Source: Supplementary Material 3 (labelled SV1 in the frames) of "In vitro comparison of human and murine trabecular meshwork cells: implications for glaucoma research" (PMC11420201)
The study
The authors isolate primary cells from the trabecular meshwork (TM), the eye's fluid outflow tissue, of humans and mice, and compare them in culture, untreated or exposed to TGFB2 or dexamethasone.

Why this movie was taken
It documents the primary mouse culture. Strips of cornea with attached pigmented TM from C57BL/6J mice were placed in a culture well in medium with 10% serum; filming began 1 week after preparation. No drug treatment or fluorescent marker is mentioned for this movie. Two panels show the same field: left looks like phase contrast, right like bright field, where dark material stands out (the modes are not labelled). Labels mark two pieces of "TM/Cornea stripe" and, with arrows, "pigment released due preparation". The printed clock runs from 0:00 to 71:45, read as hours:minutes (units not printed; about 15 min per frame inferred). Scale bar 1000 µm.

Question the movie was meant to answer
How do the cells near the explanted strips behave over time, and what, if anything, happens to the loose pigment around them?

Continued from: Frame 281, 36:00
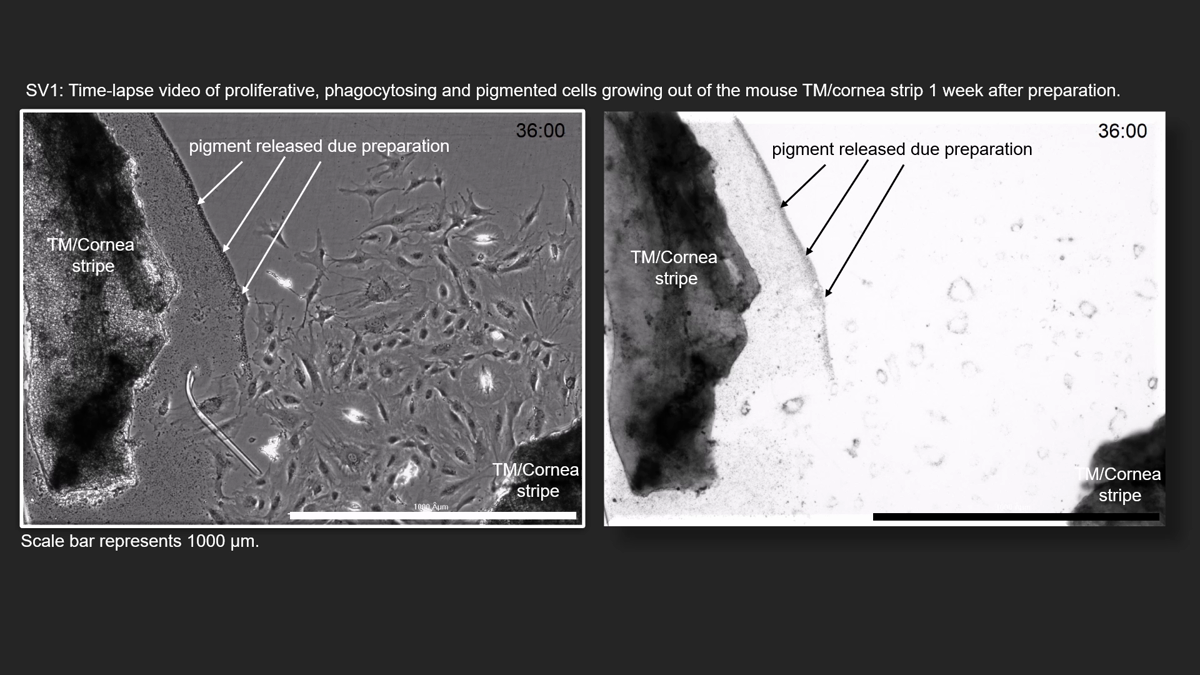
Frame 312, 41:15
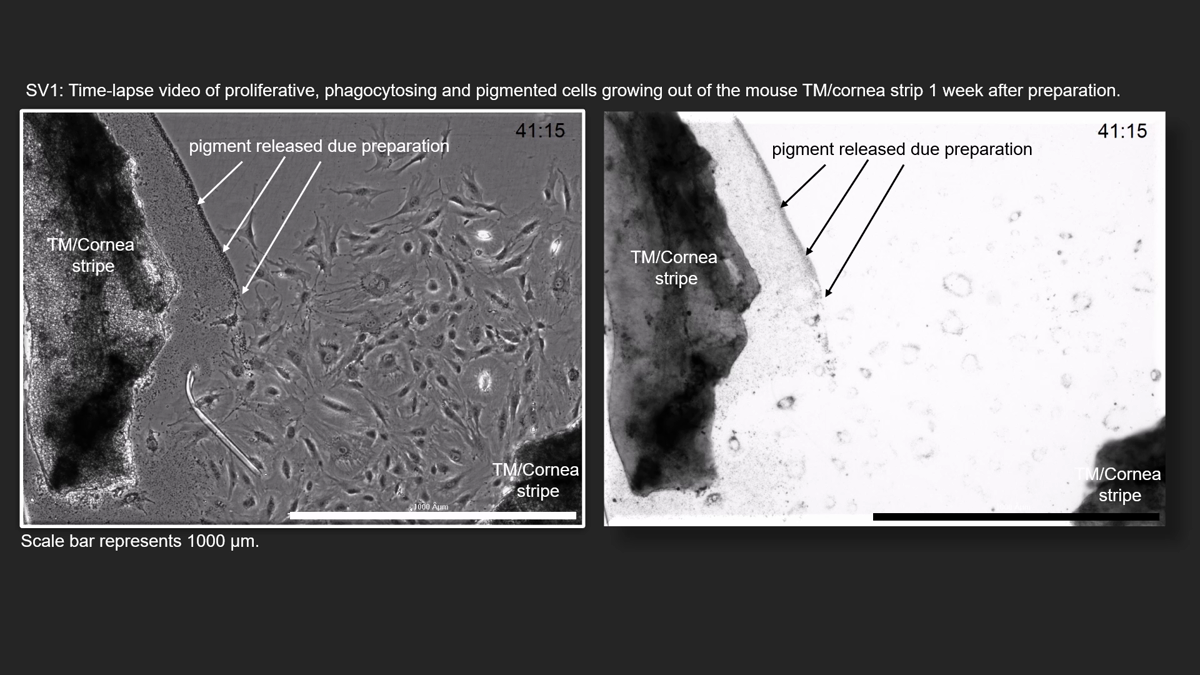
Cells at the carpet's side border have begun to break it up. The small pioneer that made contact at 33:00 held almost no dark material before; it slid down inside the granule line from about 37:00, and by 41:00 had become a dark, stellate cell reaching into the carpet with granules strung behind it. Lower down, the line was nearly continuous at 36:00 but is now notched and scattered, most visibly from about 39:30, with dark clumps among the cells there. Farther up, where few cells have arrived, the line is intact. This favours cell activity over drifting granules. Cells probably pull granules loose and gather them on their surface, and may engulf them; the hours between contact and disruption fit slow handling.

The ragged cell near the fibre separated into two pigmented daughters by 36:30, and a cell close to the border likewise split by 36:45, each still joined for a while by a thin bridge or close contact. Division is thus adding cells right beside the pigment. Two broad, disc-shaped cells, one at the upper front and one deeper in the outgrowth, still have bright, thick centres inside spread, radially fibred margins; the deeper has looked so since about 12:30. They are contracted or thickened cells, not cells in mitosis.

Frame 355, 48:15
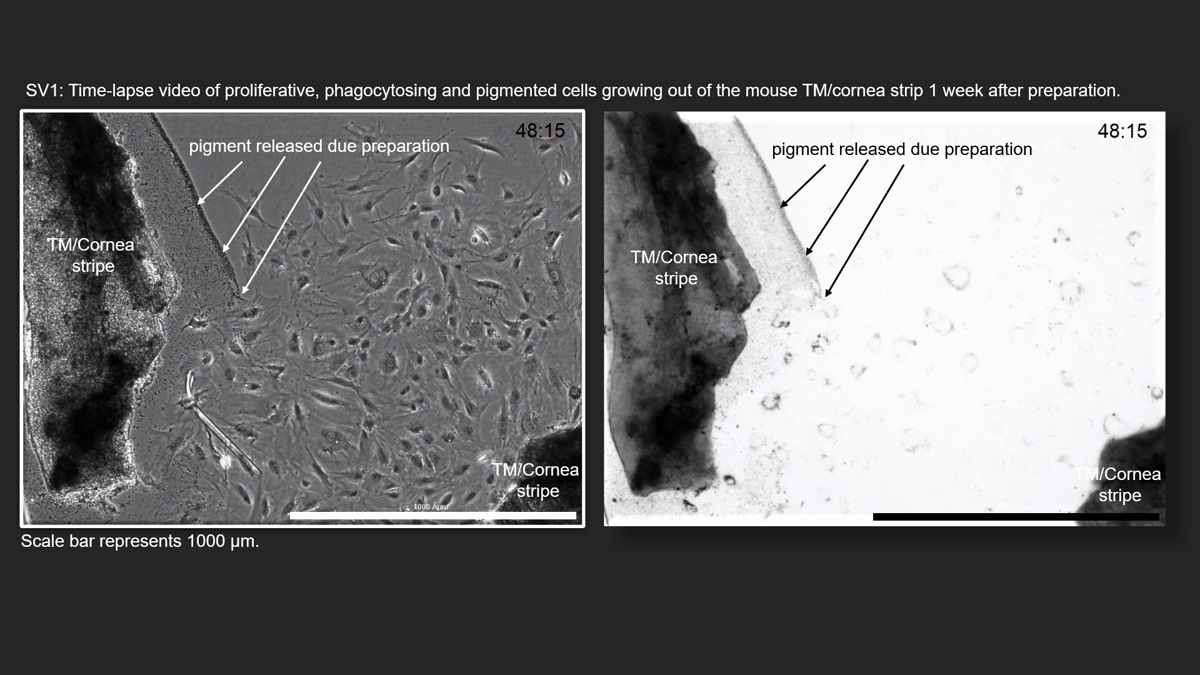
The cells are clearing the carpet from its lower corner. The frayed granule line below the corner, still present at 41:15, is largely gone by about 44:30, leaving thinner pigment with separate dark clumps and rings among the cells. Above the corner, where few cells have arrived, the border remains dense. The former pioneer shows how this happens: at 44:00 it lay inside the carpet with a dark ring round its nucleus, still joined to the border by a stretched string of granules, and by 48:15 it was more heavily loaded and the string was gone. It pulled granules along and gathered them around itself. The ring round the nucleus is where swallowed granules would lie, though internalization is not resolved.

Cells now spread through the lower carpet toward the larger strip, where only a patch of granules is left, and several lie on or wrapped around the fibre, which itself has not bent. One rounded beside it at 46:45, was two-lobed at 47:00 and then flattened; a neighbour rounded at 48:15, and its fate is open.

Proliferation continues: at 43:30 three scattered cells were newly bright, and within 15 to 30 minutes they were flat, at least two of them as pairs. The two persistently bright disc-shaped cells have dimmed as their centres thin, which fits slow relaxation.

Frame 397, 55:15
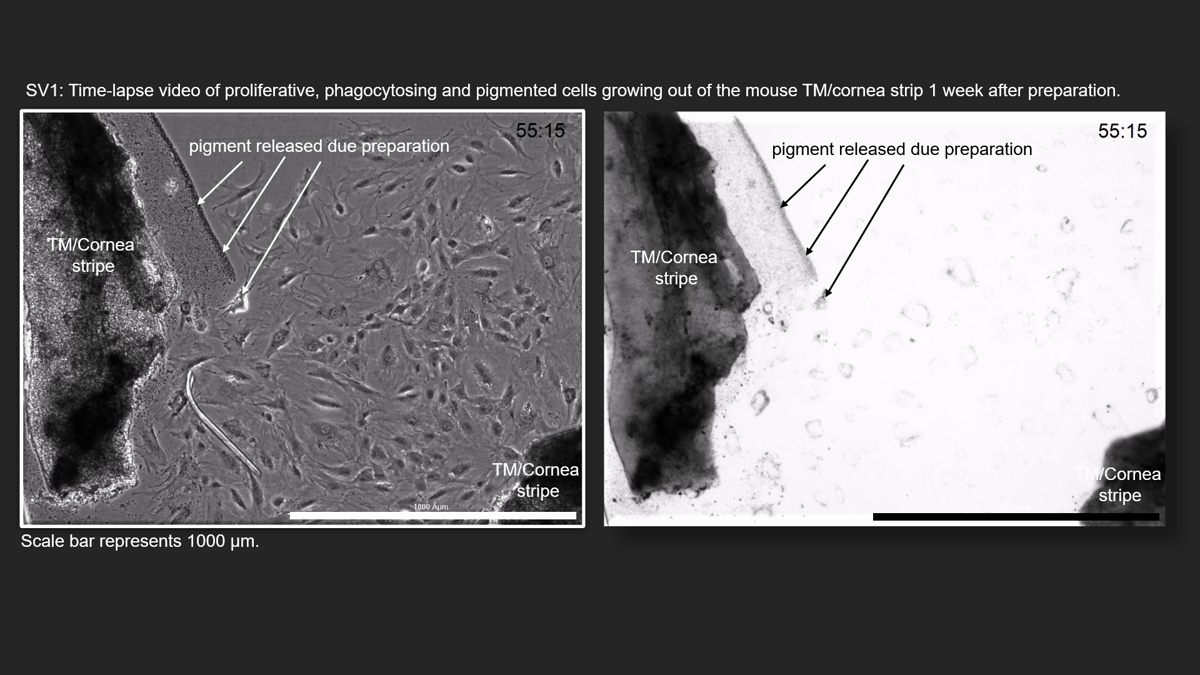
Large, flat cells are rounding up, some of them loaded with pigment. The bright, ragged mass below the border's corner at 55:15 is such a cell: until 55:00 it lay flat just under the corner with a visible nucleus and a faint melanin ring, and within 15 minutes it withdrew its margins, drawing its own melanin and attached granules into a dark clump and leaving emptier plastic beside it. The dense border's end has hardly changed, so the corner itself did not break off. This fits entry into mitosis, though detachment is possible, and it shows that rounding cells can also strip granules off the plastic.

Deeper in the outgrowth, a flat cell rounded at 49:00 and two more around 53:30 to 53:45, baring rounded patches up to roughly 150 µm wide that refilled within about an hour. Each gave two bodies side by side as it flattened, as division would. The cell that rounded by the fibre at 48:15 was flat by 49:00, making death unlikely.

Loose granules are now sparse between the fibre and the larger strip, and the remaining carpet is mostly the upper wedge. The persistently bright upper-front cell has become a flat disc with a granular centre, so it was spread and thickened rather than stuck in division.

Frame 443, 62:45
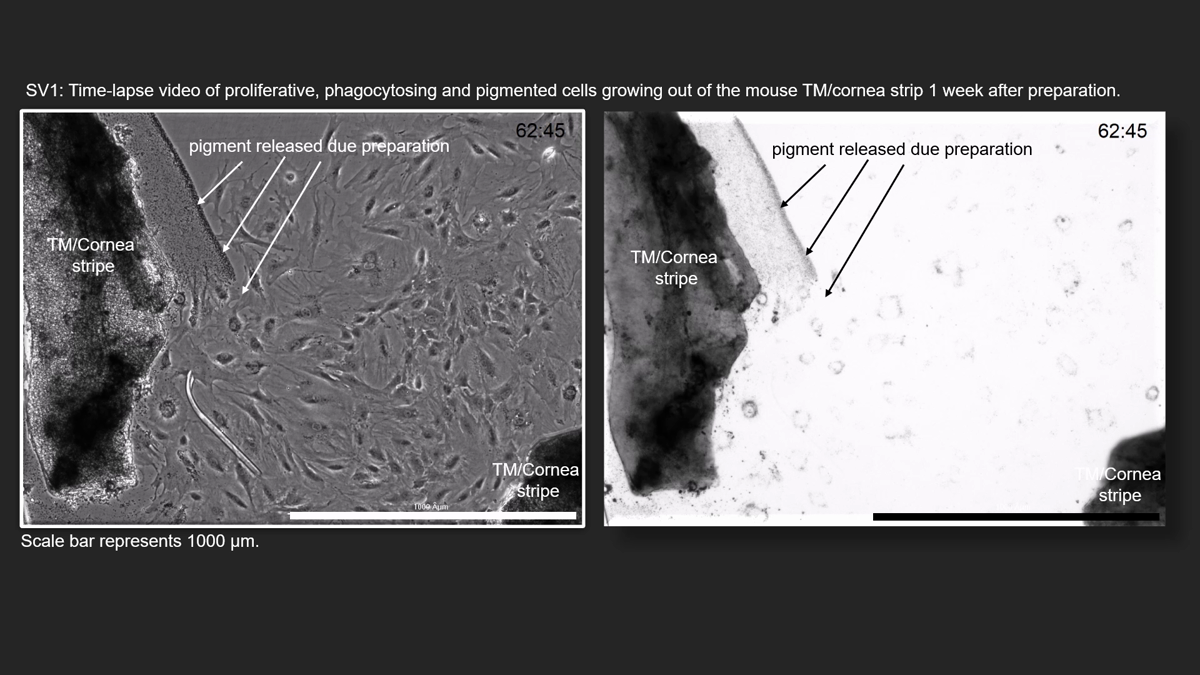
Division is now redistributing pigment beside the carpet's lower corner. The cell that rounded there at 55:15 was two-lobed by 55:45 and two cells by 56:15, one receiving most of the dark material and its sister little. A second large flat cell, roughly 200 µm off the corner, withdrew at 56:15, baring a patch of similar width, and by 57:00 to 57:30 was two flat daughters spreading back over it. A third, pigmented cell rounded at 57:30, lengthened at 58:00 and had flattened by 58:30. By 59:00 several separate dark patches or rings stood where one clump had been. Partition at division explains much of that, so the extra rings alone are not evidence of uptake.

The corner itself is little changed, and the sparsely contacted border above remains sharp, so clearing stays local. Along the larger strip the last thin carpet below the wedge has largely gone since about 52:00, with dark granule clusters left on the cells there.

One small cell deeper in the outgrowth has stayed compact and haloed since about 60:00, long for normal mitosis. The persistently bright upper-front cell is a spread disc with a granular centre.

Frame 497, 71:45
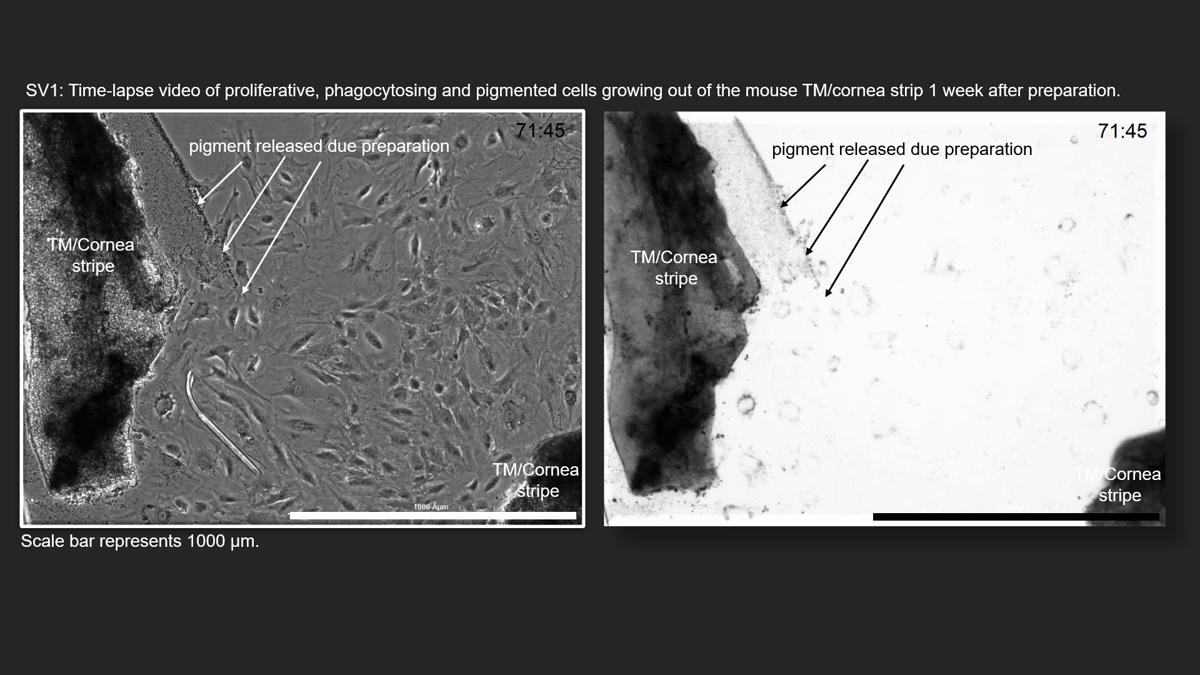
The cells are now dismantling the carpet's side border itself, and the disruption is spreading upward as they settle against it. At 62:45 that edge was a dense, nearly straight line down to the corner. It became notched around 65:45 to 67:15, and by 71:45 its lower half is broken into ragged pieces, with gaps and dark specks among adjoining cells in bright field. The least contacted stretch higher up stays continuous. This contact-linked spread supports active removal over drifting granules, with traction and phagocytosis probably working together, though swallowed and surface-bound melanin still look alike.

Cells still divide in the crowded field. Beside the border, a cell rounded at 68:45 and was two joined daughters by 69:15; near the upper front, another rounded at 68:15, was two-lobed by 69:00 and gave two bodies by 69:45. A third rounded at 71:00 and seems to be splitting now. The deeper compact cell persists, joined around 65:30 by a similar neighbour that also stays compact, favouring poor spreading or arrest over ordinary division.

Near the smaller strip, a large pigmented cell's ragged patch has reopened into a ring while the cell stayed put, so its melanin is probably being rearranged rather than gained.

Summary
Cells from the mouse meshwork/cornea strips crawl onto plastic, divide, and remove loose melanin they reach, a behaviour like the meshwork's debris clearance in the eye. At 0:00, sparse spindle and stellate cells surround the smaller strip. Small angular pioneers cross bare plastic, the outermost at about 25 µm per hour up to 12:45, while many large pigmented cells stay put. Cells round up briefly and separate into two from the first hours (1:00 to 1:45) to the last (68:45 to 69:15), which helps fill the field by 48:15.

Clearing starts at the carpet's frayed lower tip by about 10:00 to 12:45 and is about four fifths complete there by 26:00. Two grazing cells then open a clear band almost to the larger strip by 30:15. The dense side border, touched by cell bodies from about 33:00, breaks up from about 39:30. By 48:15 the lower carpet is largely cleared; by 71:45 mainly the upper wedge remains, its border ragged where cells touch it.

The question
The movie answers most of it. Cells spread, crowd and proliferate, with daughters resolved in many cases. Loose pigment is lost where cells travel: the dense border shortens by roughly 400 µm between 26:00 and 71:45, while untouched stretches keep their darkness. The cells that graze also darken. One cell's total pigment rose about threefold between 0:00 and 26:00, a second rose about threefold between 16:30 and 30:15, and a nearly unpigmented pioneer became heavily loaded within eight hours of touching the border (33:00 to 41:15). Pigmented cells away from the carpet did not gain comparably, so rounding and spreading do not explain it. The perinuclear rings persist for many hours, which supports phagocytosis, and cultured human meshwork cells do engulf pigment in electron micrographs (PMC3329506). Light microscopy here still cannot separate swallowed from surface-bound granules, and cell identity is unproven.

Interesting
The smaller strip shrinks or withdraws steadily: its margin recedes roughly 100–150 µm and becomes smoother by 71:45, its visible area roughly halving, while the larger strip does not move. Cells may be contracting or digesting its matrix, or leaving it; sliding is possible. I am confident of the retreat, not its cause. Myosin or metalloprotease inhibitors, with fiducial marks on the tissue, would separate these.

Loaded cells divide and share their melanin unequally (30:15 to 31:00, and 55:15 to 56:15). New dark cells can therefore arise without new uptake, and the load per cell is diluted by proliferation. Confidence is high for these two divisions. Following total pigment along lineages, with a pH-sensitive label on the granules, would separate uptake from inheritance.

Early pioneers carry little pigment, whereas many large pigmented cells stay put. Yet the most heavily loaded grazer travelled over 300 µm in 30 hours and then divided, so melanin itself does not stop movement or division; the sedentary cells may be a different type or state. Tracking cells given labelled melanin or beads, then staining meshwork, melanocyte and macrophage markers, would distinguish these.

